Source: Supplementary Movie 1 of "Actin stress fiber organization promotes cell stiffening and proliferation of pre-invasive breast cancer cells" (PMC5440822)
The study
The authors use MCF10A-ER-Src, a non-transformed human mammary epithelial cell line carrying v-Src fused to the ligand-binding domain of the oestrogen receptor. Adding tamoxifen (4OH-TAM) switches the Src fusion on. They study how actin, cell mechanics and cell behaviour change over time after Src induction.

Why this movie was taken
It is the vehicle control. Cells in a flat (2D) culture were given ethanol (EtOH), the solvent for tamoxifen, so Src is not induced, although the authors note that the fusion is slightly active without the drug. A companion movie shows tamoxifen-treated cells. Single panel, label-free transmitted-light DIC, no fluorescent marker; grey levels show only cell outlines and internal texture. The methods give a 10x objective on a spinning-disk microscope at 37 °C and 5% CO2. One frame every 15 min; the printed clock (hours:minutes) runs from 00:15 to 48:00. No scale bar. Whether this particular culture contained serum and growth factors is not stated.

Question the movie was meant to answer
How do the shape, attachment, movement and number of these cells change over 48 h when Src is not induced by tamoxifen?

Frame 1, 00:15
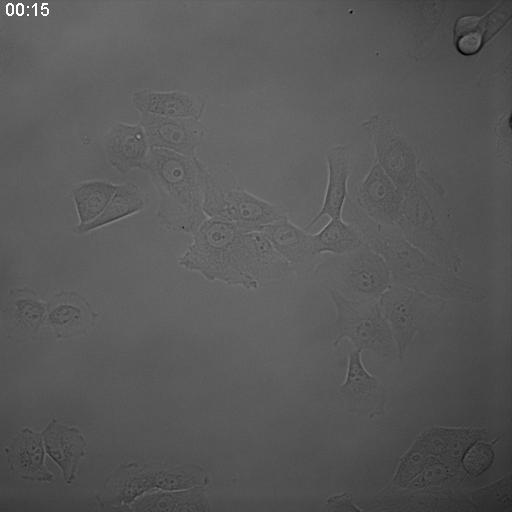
These MCF10A-ER-Src cells are non-transformed mammary epithelial cells that grip the dish through integrin adhesions, join neighbours through cadherin junctions, and use actin both to push out lamellipodia and to pull on those contacts. Their v-Src-ER fusion is held largely inactive until tamoxifen binds. With ethanol alone, the movie tests how far this system spreads, moves and multiplies with only the fusion's slight leak.

At the start the culture is sparse, and most cells are well attached: they lie so thin that DIC barely outlines them, while nuclei and nucleoli show clearly through the cytoplasm. They already form small epithelial groups, as pairs, a compact island and a loose branching chain, leaving much of the substrate free. Pairs may be recent sisters, but one frame cannot show that.

Some cells have broad, ragged margins facing open space, probably lamellipodia. Others have smooth, concave edges strung between attachment points, as in the narrow-necked cell below the chain, which suggests contractile actin tension along the edge. A rounded, high-contrast cell near the upper corner and a rounder one in the compact island are less spread; they could be entering mitosis, recently divided or weakly attached, and later frames should decide.

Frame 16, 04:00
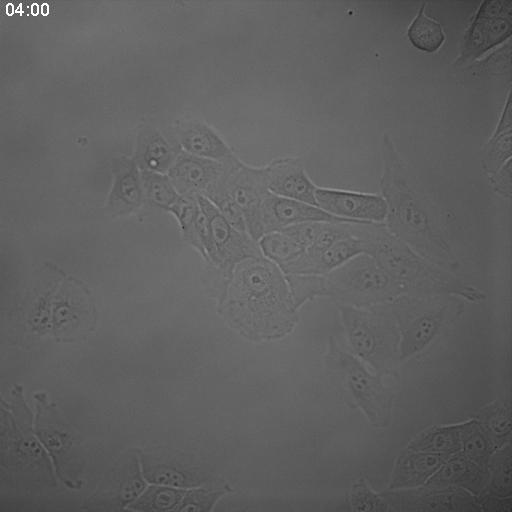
The cells are cycling, migrating and strengthening their contacts without tamoxifen. The pair beside the chain settles one question: one cell rounded up by 00:30 and had become two by 01:15, then its partner rounded and gave two small round daughters by 02:15. Known mitotic physiology explains the shape change: adhesions are dismantled and cortical actomyosin stiffens, then daughters rebuild adhesions. Here they respread within about an hour. Divisions only about an hour apart suggest the original pair were sisters.

The first two daughters, joined by a thin strand (a midbody bridge or stretched contact), moved toward the chain with the others, and by 04:00 all four lay flattened against it. Gaps within the chain closed, probably as lamellipodia made contacts that cadherins and actomyosin then tightened. The large cell at its free margin meanwhile spread a broad, fan-like lamella into open substrate.

The rounded cell in the compact island was also mitotic: it was two cells by 00:30, and both soon flattened. A cell in the chain's far arm gave two round daughters at 03:00. The bright corner cell flattened without a clear division. A cell near the upper edge that was flat at 03:30 has now rounded, keeping a tail, and may be entering mitosis or retracting.

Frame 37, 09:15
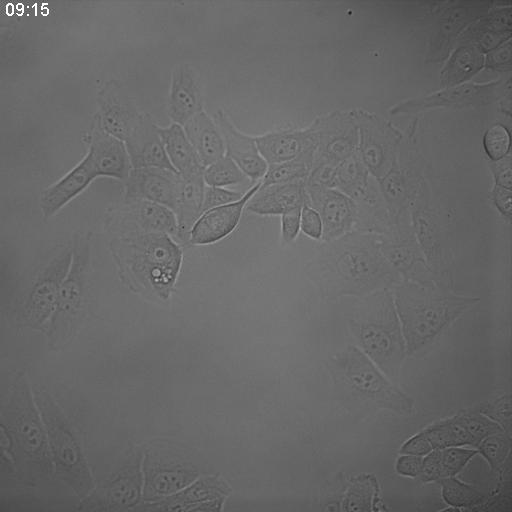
Proliferation continues without tamoxifen, while the epithelial group remodels its contacts rather than simply tightening. The tailed cell near the upper edge was in mitosis: it was two round daughters at 04:15, and both had begun to flatten by 04:45. The rod-like cell at the chain's edge became two by 04:45, a neighbour on the upper margin was two by 05:15, and three more pairs formed within the chain by 07:15. Another appeared in the compact island at 08:15. The daughters respread within about an hour, so adhesion recovers quickly after mitosis.

Cells at the chain's far end crawled outward, opening a gap around 06:45 that neighbours refilled by 08:15, probably through lamellipodia and renewed cadherin contacts. The lower margin, still flat at 08:15, has since drawn in. A cell there rounded at 09:00 and is now two small daughters. The thick, tailed cell beside them may be entering mitosis or retracting.

The large fan-shaped cell accumulated refractile vesicles from 04:45 onward, then narrowed and lost much of its lamella. Macropinosomes, swollen endolysosomes or lipid droplets could explain them; DIC cannot distinguish these.

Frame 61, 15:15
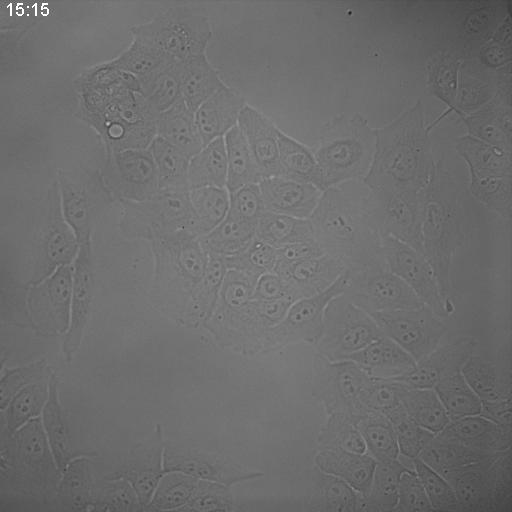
The population is expanding and joining up: the chain has become a broad, flat sheet that now meets the formerly compact island. Cells probably advance by lamellipodia, then stabilise collisions through cadherin contacts, since thin straight borders now separate tightly packed neighbours. A hole opened between the two groups when a bridging cell rounded and divided at 13:00; it had narrowed to a thin strip by 14:15 and is almost closed.

Division feeds this growth. The tailed cell at the lower margin rounded at 09:30 and was two by 09:45. Further pairs formed inside the chain at 10:15 and on its upper margin at 11:00, and soon flattened. In the isolated pair to its left, a rounded cell carried a dividing line at 11:15, and both partners had divided by 11:45, so four cells now lie there.

In the vesicle-laden cell, many small vesicles gave way to a few larger ones by 12:15 and now mainly to one large vacuole, suggesting fusion. The round bodies beside it were dividing neighbours: one sphere at 12:45 was a pair by 13:00, and a second cell gave a pair by 14:15. These daughters now make a ruffled, overlapping patch around the vesicle-laden cell, probably as they respread; its large nucleus still shows through.

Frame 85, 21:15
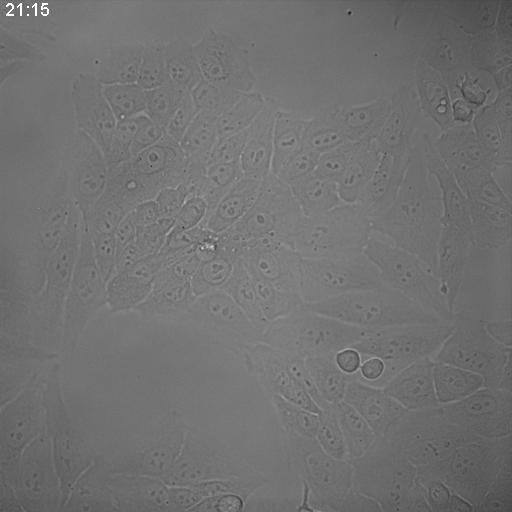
The sheet keeps growing by division, and its cells shift together to close open space. About ten pairs formed between 16:00 and 18:00; the cluster at the sheet's centre and the pair on the upper margin had flattened by 17:15. At 18:15 a swollen cell held by retraction fibres carried a metaphase-like plate and was two cells at 18:30. Fresh round pairs followed nearer the lower island at 19:15, 20:15 and now.

Cells have also filled the notch in the upper margin and reached the once-isolated foursome, probably by lamellipodial crawling and new cadherin contacts. The large gap below remains.

One cell in the sheet probably died. It was flat and nucleated at 18:30; at 18:45 refractile fragments covered its place, and its nucleus has not reappeared although its neighbours' nuclei have. The fragments have since gathered into a small clump with no hole around it. Rapid apoptotic fragmentation followed by clearance would fit, since mammary epithelial cells can clear dying neighbours (PMC3022573). A dead cell landing from the medium is less likely.

The vesicle-laden cell lost its large vacuole between 16:30 and 16:45, by rupture or release, yet stayed broad and flat with one large nucleus, which argues against lasting damage. Two spiky cells in the corner group are new daughters of a cell that was contracting at 21:00.

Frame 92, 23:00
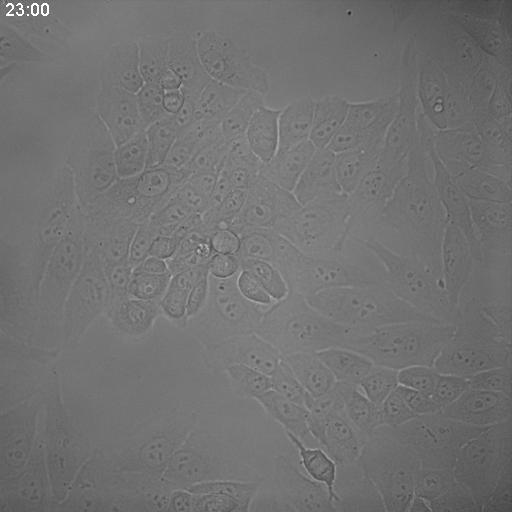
Another burst of mitoses is running through the sheet without tamoxifen: at least ten new daughter pairs appear in under two hours, clustered at its lower margin and in the lower island. The cell beside the refractile clump shows how fast shape changes. It drew in to a polygon at 22:30, was spherical by 22:45 and is now two cells, so adhesion loss, cortical rounding and cleavage took about half an hour. Daughters born in the sheet's centre by 22:15 had already flattened by 22:30.

Neighbouring cells often divide together, perhaps as sisters still in step. Divisions in the first six hours could make this a second cycle, though lineages were not traced. The paired thick cells near the clump and a contracted cell at the upper margin are probably entering mitosis.

The clump persists while its neighbours divide, so it has no obvious toxic effect. The spiky corner daughters were flattening by 21:30. Below, a tethered, spindle-shaped cell that was flat at 22:30 has thickened and carries two parallel bands, probably separating chromosomes in anaphase.

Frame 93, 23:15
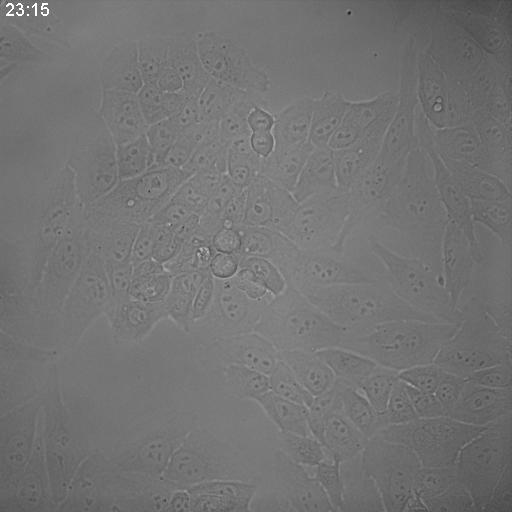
The mitotic burst continues, and one prediction is confirmed: the contracted cell at the upper margin has become two lobes joined at a narrow waist, caught in cytokinesis, each with a dark chromatin-like bar. An actomyosin ring normally drives this pinching. It went from polygon to deep furrow within 15 minutes, so it was probably already in mitosis at 23:00. The lobes lie along the polygon's long axis, as expected if cell shape orients the spindle, and no hole opens around them, so neighbours probably spread into the vacated space.

Elsewhere adhesion is being rebuilt. The round pair in the upper left has largely flattened, and the pair on the lower margin pushes thin points into the gap. The tethered cell has divided: the banded spindle of 23:00 is now two flat, textured cells, so its daughters respread within 15 minutes.

Right of the clump, one thick cell has a scalloped, low-contrast edge while its partner remains smooth. Both were flat at 22:45, so a bubbling edge now could be cortical blebbing as the cell divides; renewed spreading without division is the alternative.

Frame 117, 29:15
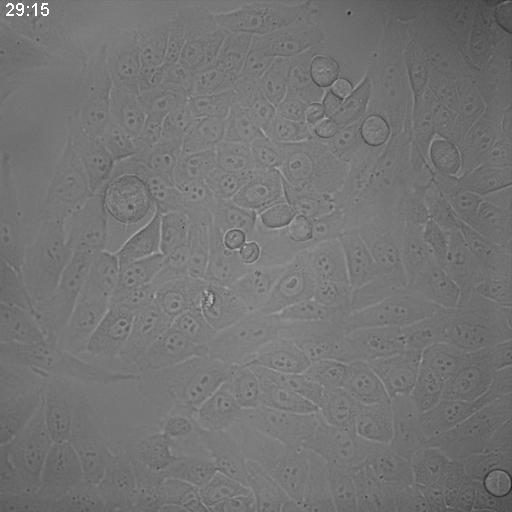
Cell division continues without tamoxifen while migration converts the separate epithelial groups into a more continuous sheet. The dumbbell cell's daughters had flattened by 24:15, and the scalloped cell beside the clump was two small round daughters by 23:30, so it had been dividing. Scattered mitoses followed, and a new cluster is now visible at the upper right margin and in the sheet's centre. Six hours is too short for the 23:00 daughters to complete another typical cycle, so other cells, out of phase with them, are probably dividing. The round cell near the lower corner carries a central line, consistent with a metaphase plate.

The former vesicle-laden cell, still flat with its one large nucleus at 28:45, has now rounded. It is about 1.6 times as wide as its rounded neighbours, or roughly four times their volume if spherical, suggesting polyploidy, with mitotic entry the likeliest cause.

Cells have advanced into much of the lower gap, probably by lamellipodial crawling aided by crowding. A flat cell that rounded at 26:00 was a strongly blebbing pair at 26:15 and two flat, nucleated cells by 26:45, so the blebbing accompanied division rather than death. The refractile clump has moved down with the surrounding cells, supporting attachment or engulfment over loose debris.

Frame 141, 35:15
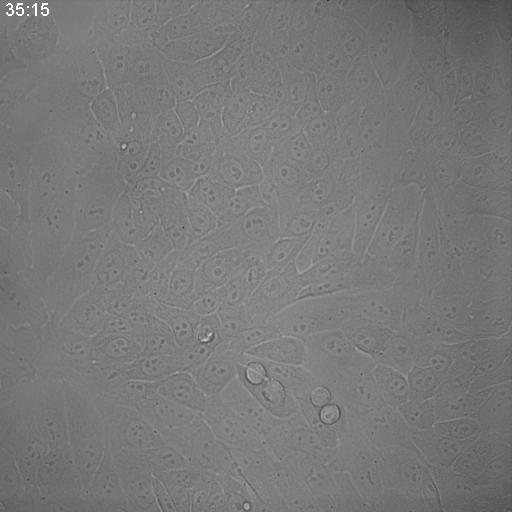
The epithelium is approaching confluence without tamoxifen: spreading daughters and migrating cells have covered most of the lower gap and upper margin, and the clusters seen at 29:15 have largely flattened into the sheet.

The giant cell confirms mitotic entry. It was a refractile sphere from 29:30 to 30:30, blebbed and cleaved at 30:45, formed two large lobes by 31:00, and by 32:45 was two flat, vesicle-rich daughters. It stayed round for about an hour or more before dividing, longer than the cell timed near 23:00, perhaps because extra chromosomes took longer to align, though DNA content is unknown.

The refractile clump is carried by a living cell, either inside it or on its surface. At 31:15 it lay within the outline of a rounded cell, and at 31:30 it sat wedged between that cell's two round daughters, whose nuclei flanked it at 32:15. Carrying it prevented neither rounding nor division.

New pairs still formed at 33:30–33:45, and rounded cells were nearly absent only around 34:30. Two new pairs now lie below the clump, so crowding has not stopped proliferation. So brief a lull probably reflects cell-cycle timing.

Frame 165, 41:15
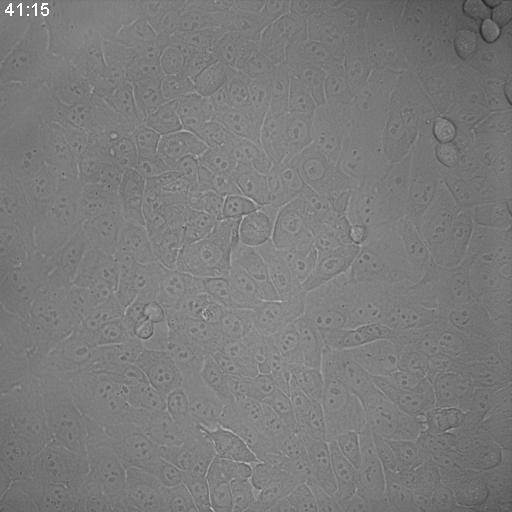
Division has picked up across the nearly closed epithelium, so the brief lull near 34:30 was not a density arrest; uneven cell-cycle timing explains it better. At least fifteen new pairs formed between 36:45 and 38:30, from a larger population than at 23:00, and several rounded cells now crowd the upper right corner. A large doublet near the sheet's centre at 37:15 had become two flat, elongated cells by 38:15, so daughters still regain adhesion within about an hour despite crowded neighbours.

The long, taut edge bordering the former gap has gone, and flat cells now occupy that space. Spreading daughters and shifting neighbours probably closed it, with cadherin contacts sealing the joins. Cells stay in one layer, with no obvious piling or lasting detachment.

Thick polygonal cells at 39:15–40:15 were also dividing: one at the left margin was two spiky daughters at 39:30, a rounded cell with a plate below was two by 40:00, and both sets then flattened. The spiky, contracted cell now at the lower margin may likewise be entering mitosis.

The refractile clump has become dimmer and more granular since 38:15, consistent with digestion after engulfment, though focus could contribute.

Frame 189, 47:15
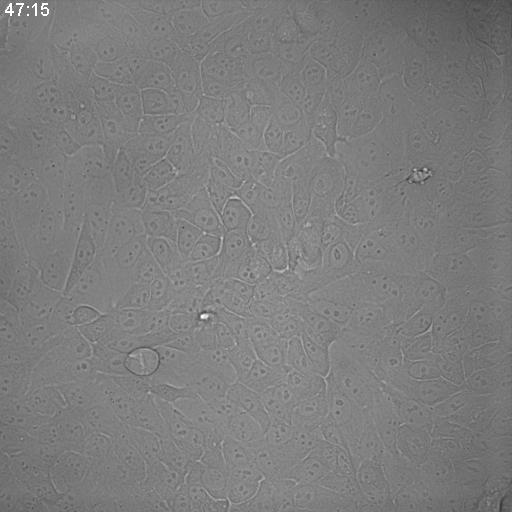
Without tamoxifen, the epithelium keeps dividing after the sheet has closed. Near the right margin a bright doublet at 43:15 was two flattening daughters by 43:30, when a neighbouring sphere already carried a plate; that sphere was two cells by 43:45 and flat by 45:15. Two spheres near the centre at 44:15 were two pairs by 44:30. Another two cells with plates at 46:00 made a cluster of four small round daughters at 46:15, which had respread by 47:15. A large round cell now carries a central line, probably a metaphase plate. Daughters settle back into the single layer, where small polygonal cells share taut borders, so there is little sign of density arrest or lasting loss of adhesion.

One cell probably died: right of centre, a flat, nucleated cell at 43:30 was replaced by scattered fragments at 43:45. These drew into a spiky body by 44:15, then a granular, refractile remnant that has persisted without an obvious hole, suggesting neighbours closed around it.

The older clump brightened again and is now compact, which weakens my digestion reading; its earlier dimming may have reflected focus or movement of the host cell. A round pair beside it at 46:15 flattened, so neighbouring cells still appear to divide.

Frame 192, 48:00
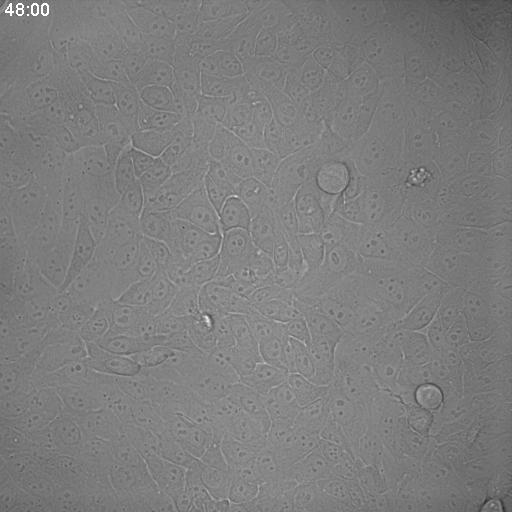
The epithelium is still dividing at 48 h without tamoxifen. The large round cell's central line was indeed a metaphase plate: it was intact at 47:30, the cell was two joined lobes at 47:45, and flat, elongated daughters lie there now. A second cell, near the centre, showed a plate at 47:30, was two cells at 47:45 and has already respread. Both divided across their plates, as expected when the spindle positions the actomyosin ring. Respreading can therefore take about 15 minutes, probably because retained contacts and retraction fibres guide re-adhesion.

Above that second pair, a cell that was flat at 47:30 carried a plate-like line at 47:45 and is now spherical. Toward the lower right, another has rounded beside a thickened neighbour, probably in mitosis. The contracted, spiky cell higher up flattened, arguing against death.

The granular remnant persists without a hole. Over 48 h, sparse groups became a nearly confluent, largely single-layered sheet whose cells detach only partly and briefly, mainly to divide.

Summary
MCF10A-ER-Src cells build an epithelium by coupling division to migration and adhesion. Known physiology supplies the mechanism: integrins anchor cells, actin drives lamellipodia, cadherins join neighbours, and mitotic cells round up before re-adhering.

At 00:15, roughly 35 cells, nearly all spread, lay in small groups with open substrate between them. Early divisions (from 00:30) added daughters that respread within about an hour, while the chain opened and resealed gaps. By 15:15 the chain and compact island had merged. Mitoses came in runs: about ten pairs at 16:00–18:00, at least ten at 21:15–23:00 and at least fifteen at 36:45–38:30. Migrating and spreading cells covered most of the remaining gaps by 35:15, and the sheet was nearly closed by 41:15.

Rounded cells almost vanished only briefly, near 34:30, and division continued to 48:00 in a crowded, largely single-layered sheet. At 47:30–48:00, two cells passed from metaphase plate to respreading daughters. Two probable deaths were seen, at 18:45 and 43:45; each time a flat cell fragmented within 15 minutes.

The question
Without tamoxifen, cells stay spread and attached, detaching only partly and briefly, mainly to divide. Nearly all the contracted, spiky or blebbing cells that could be followed proved to be dividing. Cells change from broad, thin shapes with free lamellae (00:15) to smaller, often polygonal neighbours (15:15, 48:00). Movement closes gaps (15:15, 23:15, 35:15), and cell number rises several-fold by rough count, from about 35 to roughly 200, although entry from outside the field may contribute. In the tamoxifen companion movie, by contrast, rounded cells accumulate and pile into clumps by about 41 h.

The movie answers clearly for attachment and overall shape, but only partly for movement and number, because cells were not all tracked or counted. It cannot separate Src leak or an ethanol effect from normal behaviour; that needs parental cells and untreated cultures.

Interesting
First, the cell that filled with vesicles from 04:45 lost its largest vacuole by 16:45, survived as a broad cell with one large nucleus, rounded at 29:15 and cleaved at 30:45. It was about 1.6 times as wide as other rounded cells and stayed round longer than a smaller cell timed near 23:00. It may be polyploid, with slow chromosome alignment. I am confident of the division, fairly confident that it is the same cell, but not of the ploidy. Live DNA and spindle labels would test this and show whether segregation is accurate.

Second, the clump left by the 18:45 fragmentation travelled with the sheet until 48:00, and at 31:15–31:30 the cell carrying it rounded and divided with the clump between its daughters. Epithelial cells may clear dead neighbours and still divide. Engulfment is moderately likely, but attachment to the surface is not excluded and digestion is unproven. Membrane, annexin V and lysosome markers with confocal imaging would decide.

Third, mitoses clustered in space and time around 16:00–18:00, 23:00 and 37:30, even in crowded areas. Sister synchrony is a plausible cause; local stretch or density could contribute. I am sure of the clusters, less of their cause. Lineage tracking with a FUCCI cell-cycle reporter, plus controlled stretch, would separate them.

